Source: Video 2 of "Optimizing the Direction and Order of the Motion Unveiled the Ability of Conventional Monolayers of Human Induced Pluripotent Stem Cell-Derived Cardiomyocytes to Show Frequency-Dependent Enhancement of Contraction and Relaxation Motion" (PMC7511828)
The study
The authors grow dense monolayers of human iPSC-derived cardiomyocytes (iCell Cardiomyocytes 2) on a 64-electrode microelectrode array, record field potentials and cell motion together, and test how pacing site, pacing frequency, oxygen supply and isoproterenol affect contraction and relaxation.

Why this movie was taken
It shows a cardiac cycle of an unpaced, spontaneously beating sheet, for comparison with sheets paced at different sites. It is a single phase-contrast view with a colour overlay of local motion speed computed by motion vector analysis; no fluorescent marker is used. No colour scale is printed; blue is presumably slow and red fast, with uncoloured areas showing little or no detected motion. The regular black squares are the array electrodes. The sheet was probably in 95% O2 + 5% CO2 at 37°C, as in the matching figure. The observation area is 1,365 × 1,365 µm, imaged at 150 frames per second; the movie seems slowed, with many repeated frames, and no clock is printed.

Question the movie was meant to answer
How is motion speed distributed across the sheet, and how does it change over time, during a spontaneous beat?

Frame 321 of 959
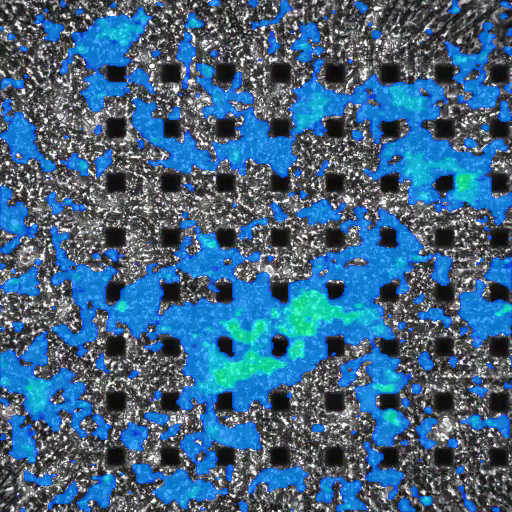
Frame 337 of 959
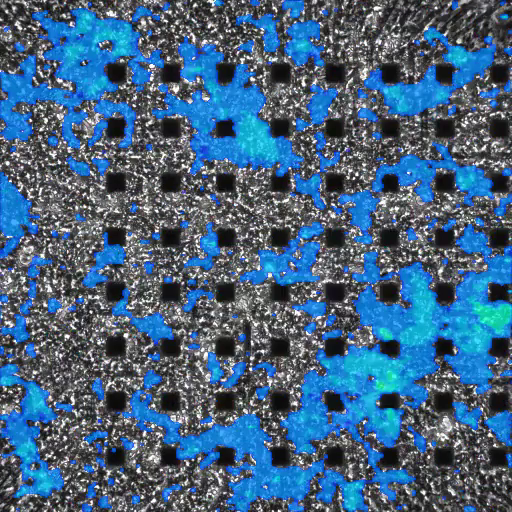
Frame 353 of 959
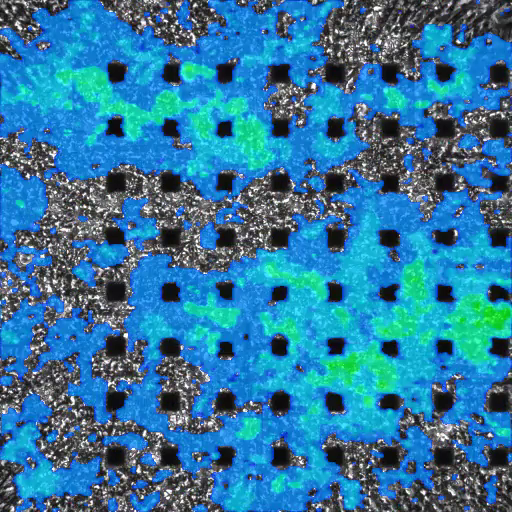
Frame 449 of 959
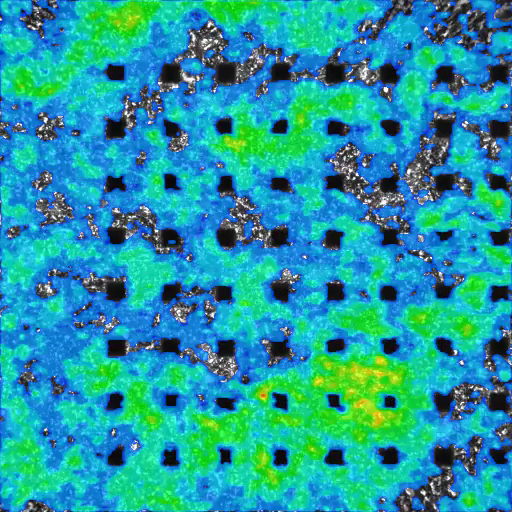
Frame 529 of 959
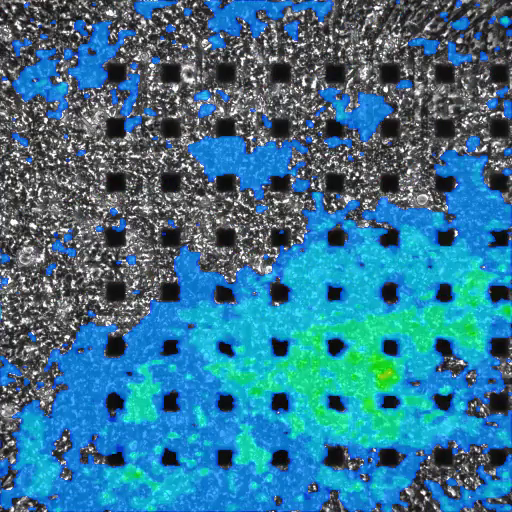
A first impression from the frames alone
One beat has three surges, and the largest carries cells through rest to the opposite side. Seen: motion rises at 225-286, falls to a lull near 337, peaks again over a broad domain at 389-430, and peaks a third time at 513. The tracked displacements in the notes put the upper-left and lower-centre cells beyond their starting positions after the second surge. Known: passive recoil of an overdamped tissue should not overshoot, and multiphasic motion from unequal pulling is reported in iPSC-derived sheets on rigid surfaces. Inference: the second surge is a handover of pulling from cells inside the domains to tissue farther out, so the broadest fast motion of the beat is neither pure contraction nor pure relaxation. A two-peak contraction/relaxation readout would then mislabel it, and drug or oxygen effects on 'relaxation speed' could really be effects on this handover.

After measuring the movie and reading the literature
Relaxing heart-cell sheet swings past its resting position
In all 10 beats measured from one cultured human heart-cell sheet, most tracked patches were pulled one way, came back and went past their resting place in the opposite direction before settling, apparently because different regions pull at different times.

A sheet of heart cells fixed to a rigid plate cannot shorten as a whole: when one part shortens, another is stretched. No force, calcium or wider-field data exist here, so the cause below is inferred, and everything measured comes from one sheet.

The heat map shows three speed surges (frames 241, 401, about 497). These are the paper's contraction, fast-relaxation and slow-relaxation peaks (Figs 2 and 4). The second is broad but not the fastest on average. The map gives no direction, so I tracked 205 patches in the raw videos. In the first spontaneous beat, patches move a median 1.5 um, come nearly back, then move out again before settling, the second time mostly the opposite way. More than 0.3 um of overshoot occurs in 155-162 of about 200 moving patches in each of four spontaneous beats and 183-185 in each of three edge-paced beats. In three beats paced at the maximum-relaxation region it is weaker: 112-117 of about 195. Electrodes stay within about 0.14 px. Rest is crossed close to the second speed peak, so slow relaxation is the way back.

Strain maps suggest why. A central band shortens by about 1.1% and is later stretched by about 0.4-0.6% in spontaneous and edge-paced beats; 43-50% of the field switches from shortened to stretched and 7-9% the reverse. The field is stretched overall at that time, so something outside must be shortening. This fits the first reader's hand-over from early to later, outer pullers, except that the early pullers lie mostly between the fast domains, and the late pullers are mostly out of view. An inertia-free model with unequal twitch durations reproduces such a reversal; conduction delay alone does not.

Against a simple version: pacing at the maximum-relaxation region leaves the band stretched by only about 0.1%, and one choice of frames shows no early/late relation. Activation order or give-way between unequal cells must also matter.

The paper comes close. Figs 1 and 7 show velocity changing sign during slow relaxation, and the text says the centre may be passively stretched, but it attributes the phases to SERCA and Na+-Ca2+ exchange. PMC9299844 already reports multiphasic motion on rigid surfaces and explains it by unequal neighbours. What remains new is the signed swing, the strain exchange and their match to the named relaxation phases. Whether drug or oxygen effects on those phases partly reflect regional timing is untested.

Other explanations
1. Give-way (length-tension) instability between stronger and weaker cells, as modelled in PMC9299844: about 18%; same family and not separable here. For: dependence on pacing site. Against as sole cause: ordered over hundreds of um, same in every beat. 
2. Conduction delay alone: about 5%. Toy model gives only -0.26/+0.11 um, but the pacing-site effect keeps some role for activation order. 
3. Inertial or elastic rebound: about 1%; tissue motion at this scale is overdamped (established knowledge). 
4. Stage, focus or tracking artefact: about 3%. Against: electrodes still, domains move in different directions, beats nearly identical. Focus not tested. 
5. The paper's two calcium-removal phases (SERCA fast, NCX slow) as sole cause: about 3%. May set cell timing, but does not itself predict passing through rest. In favour of a link: Fig. 4 places slow relaxation after the second field-potential peak.

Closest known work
PMC9299844 (opened in passages), the nearest. Same: iPSC-cardiomyocyte sheets including iCell2 on rigid surfaces, multi-peak motion differing between neighbouring regions despite uniform action potentials, lost on detachment or soft gel, model of cells stretching neighbours, drug-readout implications. Left as new: a signed swing through rest counted in 10 beats of one sheet, a shortened-then-stretched band, and the match of the rest crossing with the 'fast relaxation' peak. Its figures were not opened, so an equivalent trace there cannot be excluded. 
PMC7511828 (source, opened): plots signed velocity but does not name the overshoot. 
PMC13628578 and PMC3984432: search openings only, not opened.

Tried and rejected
Checks failed and were rerun in smaller parts. The first strain map (sparse grid, sd 12-16%, positive early/late correlation +0.39) was ill-conditioned and replaced by the dense fit. Conduction delay alone tested: too small. Stage motion tested: rejected. A simple sign reversal of the edge-to-MRR difference was looked for and not found. In S5 the result depends on the early frame chosen: with frame 131 the early/late strain correlation is -0.01, with 147 it is -0.31. First S5 estimate had 42% of blocks reversed by vector cosine, so a full reversal is not the rule under MRR pacing. Searches for a signed overshoot report found none.

